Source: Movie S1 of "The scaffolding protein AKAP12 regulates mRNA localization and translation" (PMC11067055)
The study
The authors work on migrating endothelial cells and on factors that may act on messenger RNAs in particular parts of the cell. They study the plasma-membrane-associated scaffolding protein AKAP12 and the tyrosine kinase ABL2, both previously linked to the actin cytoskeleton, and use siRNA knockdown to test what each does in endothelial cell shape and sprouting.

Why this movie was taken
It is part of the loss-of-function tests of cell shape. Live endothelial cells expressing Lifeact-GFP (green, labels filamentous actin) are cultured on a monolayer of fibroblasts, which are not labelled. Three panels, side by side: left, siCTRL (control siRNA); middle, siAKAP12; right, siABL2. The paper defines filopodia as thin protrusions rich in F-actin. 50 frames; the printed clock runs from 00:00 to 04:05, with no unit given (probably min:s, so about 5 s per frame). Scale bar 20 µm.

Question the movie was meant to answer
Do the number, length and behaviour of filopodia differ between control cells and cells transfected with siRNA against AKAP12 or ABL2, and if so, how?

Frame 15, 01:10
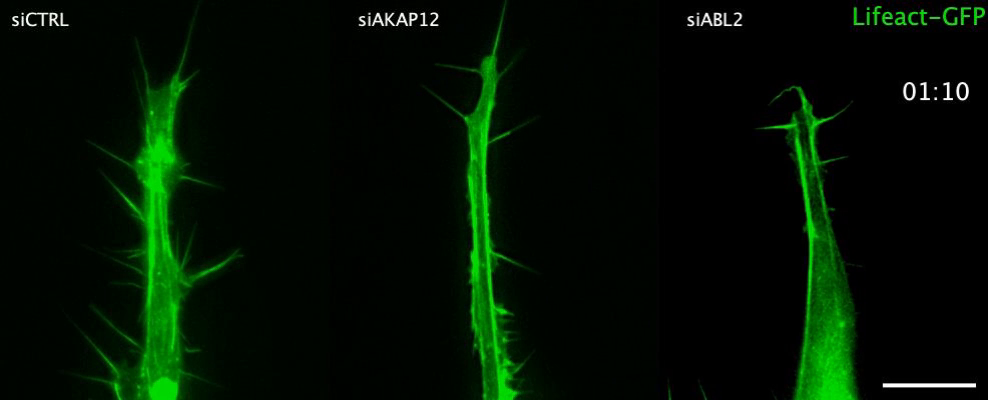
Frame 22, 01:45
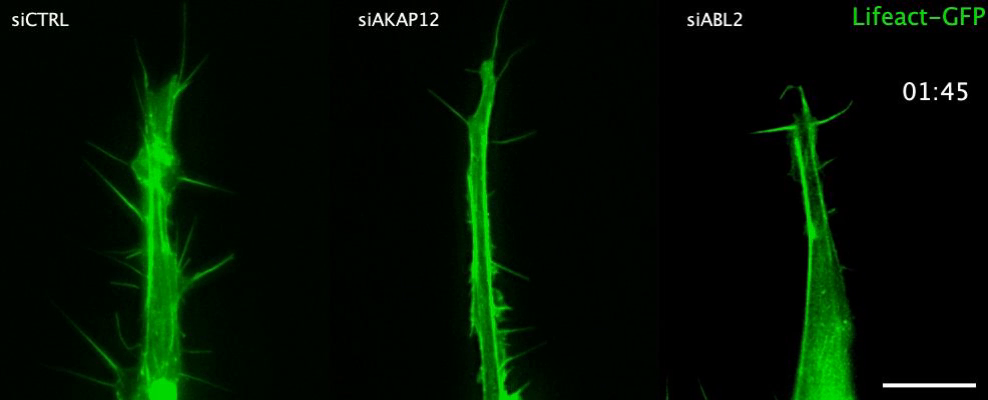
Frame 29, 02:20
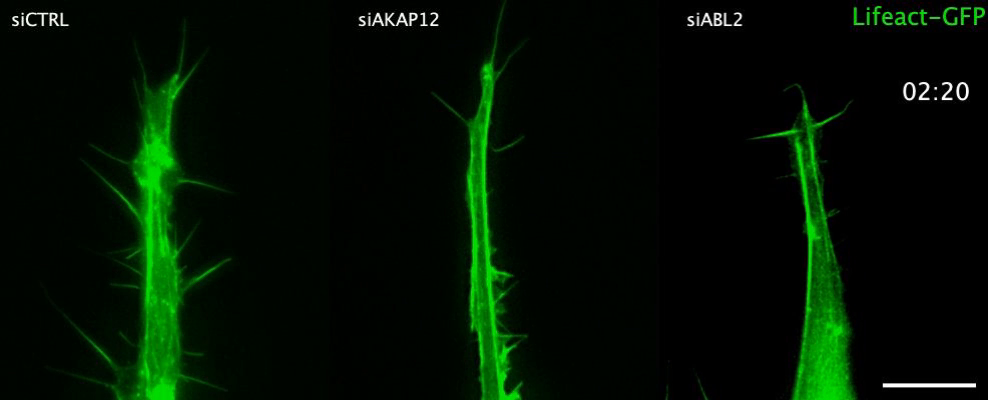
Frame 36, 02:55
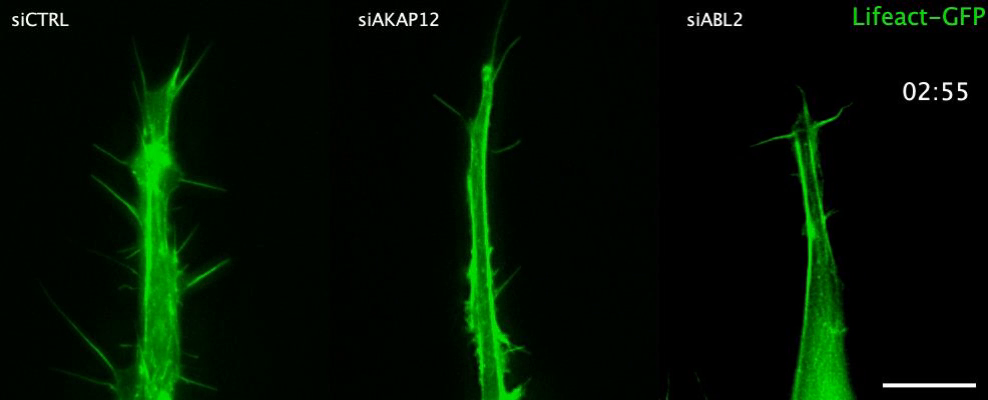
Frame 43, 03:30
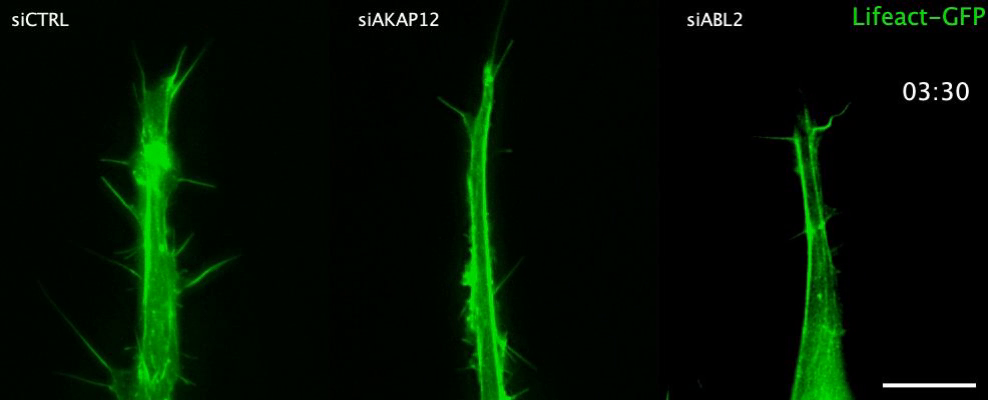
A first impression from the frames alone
Actin gathers at the bare siABL2 margin and makes only a tiny nub, as if filopodial initiation stalls. Seen: a bright actin spot near the right margin brightens and comes to lie closer to the edge, stretches into a short line with a small nub by about frame 36, and fades by frame 50 without a lasting filopodium. Near the tip of the same cell, side filopodia reach about 10 µm. Inference: actin assembly at the rear edge is possible, but the step that turns a patch into a growing bundle may fail there, through missing tip elongators, poor bundling or high membrane tension. This would place the defect between initiation and elongation and make it local rather than cell-wide. The spot could also be an adhesion or an endocytic patch unrelated to filopodia.

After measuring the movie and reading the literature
Retracting cell edge brings up an old actin knot
In the one ABL2-knockdown cell filmed, an actin knot that was there from the first frame ends up nearer the edge because the edge pulls inward, and its single tiny nub appears mainly because the edge beside it recedes faster, not because a filopodium clearly grew and stalled.

Two needed tests cannot be run: no marker tells an adhesion from a filopodial tip complex, and with one cell per condition no ABL2 effect can be tested. One test came out partly against my reading and is given below.

The first reader saw an actin spot gather at the siABL2 rear margin, make a nub and fade, and proposed stalled filopodial initiation. The objects are real: one node and one nub, in one cell. The nub projects about 1 µm at frames 28-45, against 0.4 µm or less on featureless margin, without saturation or repeated frames.

The story is different. The node is already there in frame 1 and brightens modestly twice, at frames 9-18 and 24-33. It gets closer to the edge because the right margin retracts 3.2-4.7 µm, while the node itself moves inward by about 2.8 µm.

The main test is tip motion. In frames 17-31 the tip drifts inward at 0.14 px per frame while the edge beside it recedes at 0.35; in frames 27-41 the rates are 0.50 and 0.66. The tip makes no lasting outward step above 0.2 µm. The same method detects growth at two other places on this margin, to 3.5 and 3.3 µm. So the nub appears mainly because the edge recedes faster than the tip.

Against this, node-to-tip distance grew by about 0.3-0.4 µm in frames 17-31, though not in frames 27-41, and it shrank over the whole movie. With the second brightening, this leaves room for a brief abortive extension. The tip also recedes after frame 31, so the nub is not a classic retraction fibre fixed to the substrate. I put differential retraction at about 65% and an abortive filopodium at about 20%. The node's identity, contractile or adhesive, is untested.

A local block is further weakened because 2 of 3 bright marginal patches followed in this cell sit beside protrusions of about 3 µm or more, though these are nearer the tip and their origin was not traced.

The paper's text, Figs. 1 and 2 and SI passages report fewer and shorter filopodia but no patches or stalled initiation. The nearest opened paper describes retraction fibres and stress-fibre condensation as fibroblast edges retract. ABL2 depletion in HUVECs reduced thrombin-induced retraction, so this retraction should not be credited to the knockdown. The event is single, ordinary and of low interest.

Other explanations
(a) Abortive filopodium. For: brightening just before the nub, line from node to nub, 0.3-0.4 µm gain relative to the node in frames 17-31. Against: no advance in the image frame, no gain in frames 27-41, node present 2 min earlier. About 20%. Deciding test, not possible here: tip and adhesion markers with Lifeact.
(b) Focal adhesion, or a fold or ruffle at the corner, not linked to retraction. For: fibres converge on it. Against: it slides 3-4 µm, unlike a fixed adhesion. About 12%.
(c) Endocytic patch. Against: tracked in 48 of 50 frames, about 4 min, multi-part. About 2%.
(d) Noise, compression, bleaching or focus. Against: nub exceeds featureless margin; panel mean 129 to 120. About 1%.
A regional block is also weakened because other bright marginal patches in the same cell sit beside protrusions: right margin y about 210-221 (3.3 µm) and left margin y about 230 (3-4 µm by eye, frames 41-47). That is 2 of the 3 patches I followed; whether those patches seeded the protrusions was not traced, and both lie nearer the tip than the broad rear.

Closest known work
Nearest, PMC4766498 (opened, passages): when fibroblast edges retract, the lamellipodial network is lost, edge retraction fibres appear, and radial stress fibres condense or re-form. Same: short actin projections revealed by edge retraction. Differs: drug-pulsed fibroblasts; here the tip is not held still after frame 31. Left as new: only that it is seen once in an siABL2 HUVEC.
PMC5708734 (opened, passages): moving Lifeact-labelled cortical actin nodes, myosin II-dependent; smaller, NRK cells.
PMC5651867 (opened, passages): actin, Arp2/3, vinculin and integrin gather at the leading edge before myosin X starts filopodia; supports the patch-to-filopodium idea, but filopodia do extend.
PMC5626553 (opened, passages): Filopodyan; ENA peaks 2 s before filopodia form; candidates can be filtered by tip movement.
PMC7996118 (opened, passages): ABL2-depleted HUVECs have more active RhoA and Rac1, more peripheral adhesions and less thrombin-induced retraction; does not predict this retraction.
PMC4167701 (opened, passages): filopodial shaft adhesions mature where the lamellipodium cycles; spreading fibroblasts, not stub exposure.

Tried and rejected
Saturation, duplicate frames and bleaching checked and rejected as causes. Row 'rear' in a check (10-13 µm) is the scale bar and is discarded. A first claim that the tip never gains on anything was dropped: a check shows a small gain on the node in frames 17-31. A plain retraction fibre fixed to the substrate was dropped because the tip recedes after frame 31. The blob count is too crude for a fraction of abortive patches, so no siCTRL-versus-siABL2 rate is claimed. The y about 250 control reached only 1.6 µm and is not used.

